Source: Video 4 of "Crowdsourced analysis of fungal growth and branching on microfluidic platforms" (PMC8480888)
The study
Several laboratories grew filamentous fungi in identical microfluidic devices, filmed them with small automated microscopes, and compared growth speed in straight channels and passage through three maze designs (honeycomb, square, boomerang).

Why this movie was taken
It is the square-maze example for Rhizopus stolonifer (strain NRRL 66455), grown from spores in liquid malt extract-yeast extract medium. The maze is a grid of orthogonal channels, in a layer 10 µm deep, that forces 90° turns. Single panel, grey transmitted-light image, no fluorescent marker. The caption sets time zero at the frame where the hypha enters the maze. The printed clock runs from 00:00 to 10:45; with 44 frames this fits hours:minutes at 15 min per frame, although the caption says minutes. The methods give 5 min intervals for the original runs and 15 min for follow-up runs, so which run this is remains unsure. No scale bar is shown, and the direction of entry is not labelled.

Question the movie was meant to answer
How do the hyphae grow through a maze of right-angle turns, which channels do they enter, and when?

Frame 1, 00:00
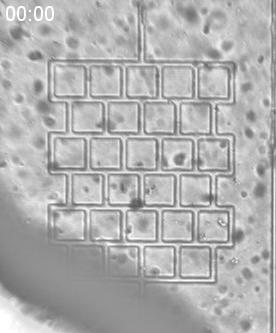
Rhizopus stolonifer, a fast-growing bread mould of the Mucoromycota, grows as branching hyphae that are largely without cross-walls, so cytoplasm and nuclei can flow over long distances toward the advancing tips. From other work, each tip extends by turgor pushing on a soft apex, while motors on the cytoskeleton deliver vesicles carrying membrane and enzymes that build the chitin- and chitosan-rich wall. Behind the tip the wall stiffens, so a hypha steers only at its apex or by starting a new branch.

The maze tests that steering. Its blocks are offset from row to row, so a tip leaving a channel between two blocks runs into the face of the next and must turn 90°, branch or stall. The 10 µm depth keeps hyphae nearly in one plane.

At time zero the maze itself looks uncolonised, but a hypha is already in the access channel that joins the top row. Dark contents fill the upper part of that channel and end in a front about one block row short of the maze, with the channel clear below it. The caption's entry therefore means the approach, not the first block. The opposite end and lower corner lie under a blurred shadow, probably the edge of an inlet or liquid reservoir, so growth there could be hidden. The scattered round spots lie mostly outside the channels and are probably debris or surface marks; none can be called a spore.

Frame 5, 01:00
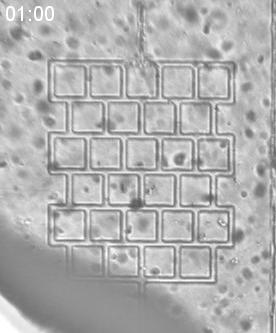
The Rhizopus mycelium has reached the maze through the access channel at the top row and is branching where it meets its first obstacle. The channel's lower part turns grainy by 00:15, the contents reach the mouth around 00:30, and by 00:45 a tuft of short, fine processes appears against the face of the middle block. By 01:00 the tuft has spread both ways along the top channel, by roughly half a block to each side, and blurs the block's upper edge.

The fungus therefore does not make one clean turn. Probably the blocked apex lost its single focus of vesicle delivery, and new tips formed at or just behind it, so both directions are tried at once. Several hyphae arriving together could look the same, and I cannot count tips. Some processes may also be slipping between block and floor.

The remaining channels show no traceable hyphae. The retreating shadow at the far end, probably shifting liquid, exposes more of them, so the first note's worry about hidden growth there eases.

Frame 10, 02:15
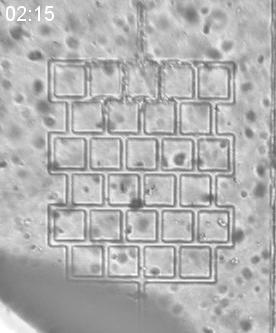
The Rhizopus mycelium now splits at each obstacle instead of sending one hypha along one route. By 01:15 hyphae enter both channels flanking the middle top block, and by 01:45 they have run its length, the left one slightly ahead. They then meet the offset second row, and by 02:00 growth fills most of the cross-channel beneath the block, so the block is nearly encircled. By 02:15 that growth has spread further both ways and is about a third of the way down two second-row channels, one left of centre and the central one. The top channel keeps filling outward as well, over the neighbouring blocks, and on the right reaches the mouth of the next channel.

Growth therefore continues in several directions at once. Probably blocked apices split or turn: in Neurospora, a tip that hits a wall nearly head-on loses its apical vesicle cluster and forms two daughter hyphae that run opposite ways along the wall (PMC6613077). Whether Rhizopus tips do the same inside cannot be seen here. Hyphae from the two sides seem to meet below the block, but I cannot tell whether they fuse; in Mucoromycota vegetative fusion is generally rare.

The lower rows show no traceable hyphae, including the end now clearing of shadow, which supports colonisation from the top alone.

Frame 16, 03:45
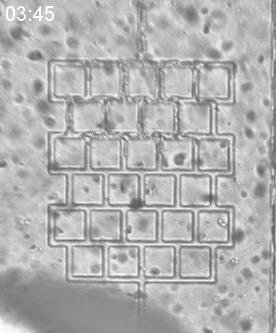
The Rhizopus mycelium advances one more row as a broad front, repeating its split at each block face. Hyphae run down the second-row channels left of centre and at the centre and reach the next cross-channel by about 02:45 to 03:00; the channel to their right follows by 03:15. Growth turns sideways there by 03:15 and spreads under the middle blocks by 03:30. By 03:45 it is entering third-row channels, while the left edge channel of the second row has also filled.

On the right one hypha can be followed singly. It leaves the top channel, bends down beside the outermost block between about 02:30 and 03:15, and turns right at the next row without a visible left branch, arriving near the mouth of the right edge channel by 03:45. So a tip here can turn, not only split. The right edge channel itself still looks clear.

The front takes roughly 60 to 75 min per row, much as before, so repeated turns and branches have not visibly slowed it. Probably each tip draws on its own nearby cytoplasm: in R. stolonifer the last 500 µm of a hypha can sustain its own growth when cut off (PMC7138781). The lag at the left side fits a longer path from the entrance. Rows four to six show no traceable hyphae.

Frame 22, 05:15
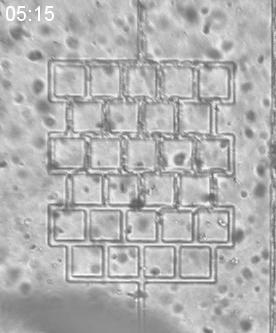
The Rhizopus front crosses two more obstacle lines and speeds up, and its lead moves to the right. Hyphae reach the bottom of the third-row channels by about 04:00 to 04:15 and spread along the next cross-channel by 04:30. The fourth-row channels right of centre and at the right edge fill first, between 04:15 and 04:45; the central one follows by 05:00 and the left ones between 04:45 and 05:15. By 05:15 growth has spread along the fifth-row blocks on the right and starts down two channels there.

Within the channels, growth moves at nearly two block rows per hour in the fourth row, against about one in the first two rows. More tips have therefore not meant slower tips so far. Earlier the left was slightly ahead, so a fixed turning bias is unlikely; each local lead probably depends on which branch gets a clear channel first.

The single hypha on the right stops at the mouth of the second-row right edge channel by about 04:15, and that channel stays clear. The right edge two rows down was reached sideways instead.

Older hyphae gain no territory, as expected if extension is confined to tips, but their contents keep changing. The fine growth around the top blocks becomes smoother, perhaps as cytoplasm moves forward and vacuoles enlarge. The sixth row remains clear.

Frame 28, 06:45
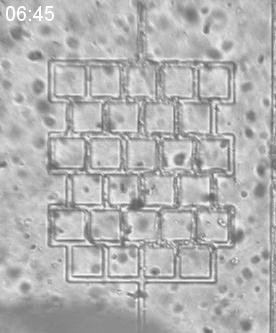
The Rhizopus front crosses the fifth row and starts into the last line of blocks, with the right still leading. Growth in the channel right of centre and the next one out reaches the sixth-row faces by about 05:45 to 06:00 and spreads along them by 06:30. Between 06:30 and 06:45 it enters the sixth-row channel right of centre and the one at the right edge. The remaining fifth-row channels, including both edges, fill between about 05:45 and 06:30. The front still takes roughly an hour or a little more per row.

On the left, another single hypha can be followed. It enters from the left by 05:45, bends down between the first and second blocks, reaches the bottom by 06:30 and turns right, with no growth seen to the left. Again a tip turns rather than visibly splitting. In Neurospora, tips that meet a wall at a shallow angle keep their former heading through the apical vesicle cluster and microtubules, but near-perpendicular contact erases that memory (PMC6613077). These turns are right angles, so simple wall geometry or the nearest opening is at least as likely an explanation as memory, and an unseen left branch is possible.

The left sixth-row channels and the exit look clear.

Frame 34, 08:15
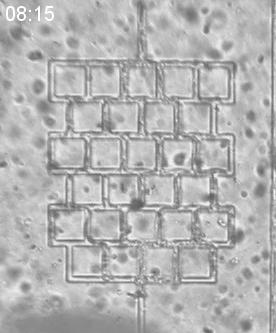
The Rhizopus mycelium crosses the last row and enters the mouth of the exit. Four of the five sixth-row channels fill side by side: the one right of centre reaches the bottom wall by 07:30, and the central, left inner and right edge ones follow around 07:45. The hypha right of centre then spreads along the bottom wall toward the exit. The central hypha, directly above, arrives first, by 08:00; growth from the right joins it by 08:15, when the first short stretch of the exit channel is occupied.

All four channels fill at about 0.7 to 0.9 block rows per hour, less than half the fourth-row pace, and the front took about 90 min from the previous cross-channel. This is a real slowing shared by every route. It could reflect supply divided among many tips, depleted medium or the narrow space; the movie cannot separate these.

The hypha followed on the left turns down into the first inner channel around 07:00, reaches the bottom by about 07:45 and by 08:15 has begun turning right again along the wall. It has now alternated right and down twice, which also fits simply taking the first opening. The right edge hypha, by contrast, stops in the bottom corner. The left edge channel remains clear.

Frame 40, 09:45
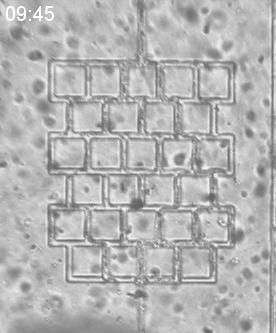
The Rhizopus mycelium now completes the maze. From the exit mouth, growth emerges beyond the first dark mark by 08:45, moves down the channel through 09:00 and 09:15, and by 09:45 occupies its visible length, roughly nine hours after it reached the first block.

The hypha followed on the left does not reach the exit. It completes its right turn and runs along the bottom wall for a little under half a block by 08:30, then stops. A short clear gap, about a third of a block, remains between it and the growth at the exit junction, and does not close. Its apex has probably lost polarised growth; supply, or the nearness of the other hyphae, could be the reason, and nothing here decides between them.

Around the same time, between 08:15 and 08:45, the left-hand channels of the second to fourth rows turn paler together, and the dark fifth-row stretch of the followed hypha becomes patchy by about 09:15. Empty channels do not change, so focus alone is an unlikely cause. Cytoplasm may be withdrawing or vacuoles enlarging along a route whose tip has stopped, though the order of cause and effect is unknown.

Beaded contents of the left inner sixth-row channel rearrange between frames, consistent with organelles and cytoplasm moving. The outer left sixth-row channel remains clear, so the exit was reached without filling every route.

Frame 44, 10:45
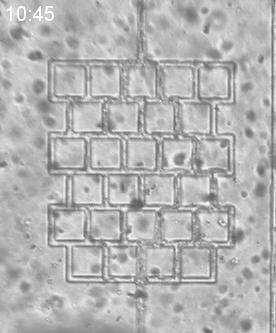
The Rhizopus network gains no visible new territory this hour. Through-routes are established, and the visible change is inside older hyphae. In the exit channel the granular contents look somewhat denser by 10:45, which could be following hyphae or more cytoplasm; any leading tip is already beyond view.

Behind the front, the clearest trend is in the hypha followed on the left. Its stretch in the left inner sixth-row channel changes from beaded to a pale, nearly clear interior between two walls by 10:45. This looks like an emptying or vacuolating hypha, which fits its stopped tip, although a slight focus change could add to it. The left second-row channels keep changing texture without a net trend, whereas the central sixth-row channel changes little. Active transport is probable in the former, but 15 min sampling cannot give a flow direction.

The followed hypha still shows no advance along the bottom wall, so its stall now lasts about two and a quarter hours. Of the 33 channels between rows of blocks and along their edges, six remain uncolonised: three in the top row, the right edges of the second and third rows, and the outer left of the sixth. The mycelium therefore solves this maze by splitting, turning and advancing in parallel: some branches stop while others reach the exit, and full occupation is unnecessary.

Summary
Rhizopus stolonifer grows by tip extension. Turgor expands a soft apex while vesicles deliver new wall material, and the cytoplasm is largely undivided (known from other work). Here the mycelium advances as a branching front, spreading sideways at each offset block and then entering several channels ahead. Reading the clock as hours:minutes, a hypha lies in the access channel at 00:00, reaches the first block by about 00:45 and has nearly encircled it by 02:00. Growth enters third-row channels by 03:45, starts into the fifth row by 05:15, touches the sixth-row blocks by about 06:00, reaches the exit junction by 08:00, is in the exit mouth by 08:15 and occupies the visible exit channel by 09:45. Growth within channels speeds up from about one block row per hour in the first two rows to nearly two in the fourth, then falls to about 0.75 in the sixth. The local lead shifts from left to right. One left-hand hypha turns repeatedly, then stops at 08:30. In the last hour, visible change is inside older hyphae.

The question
The movie answers most of it. The mycelium passes the right-angle turns by spreading both ways and advancing in parallel (02:15, 05:15, 08:15), with no fixed left or right preference. It shows when each channel fills, to within about 15 to 30 min: 27 of 33 are colonised, and six stay clear to 10:45 (three in the top row, the right edges of the second and third, the outer left of the sixth). The central sixth-row channel brings growth to the exit junction first. It does not generally separate a turning tip from a new branch, because single apices are rarely resolved; one right-hand hypha (02:30 to 04:15) and one left-hand hypha (05:45 to 08:30) are exceptions, and both turn without a visible second branch. Absolute speed is unavailable without a scale bar, and the clock unit is inferred.

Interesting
1. All four occupied sixth-row channels fill at less than half the fourth-row pace. I am confident of the slowing, not of its cause: supply shared among more tips or depleted medium are both possible. In R. stolonifer the last 500 µm of a hypha can sustain its own growth (PMC7138781), which argues against simple dependence on distant supply. Test: replace the medium midway, or sever side branches by laser, and remeasure speed.

2. The left hypha turns right along the bottom wall, then stops at 08:30 about a third of a block short of the growth at the exit junction, and the gap never closes. The left-hand channels behind it turn paler between 08:15 and 08:45, and its own last stretch looks almost empty by 10:45. Loss of polarity, withdrawal of cytoplasm or avoidance of neighbours could explain this; I am fairly sure of the stall, less of the link. Test: label nuclei, vacuoles and apical vesicles and film every few seconds.

3. Certain edge channels remain empty although neighbouring ones fill, and a right-hand hypha stops at the very mouth of one. This could be chance, longer paths or avoidance of nearby hyphae. Confidence in avoidance is low. Test: map occupancy across replicates against a random-branching model, with and without medium flow.

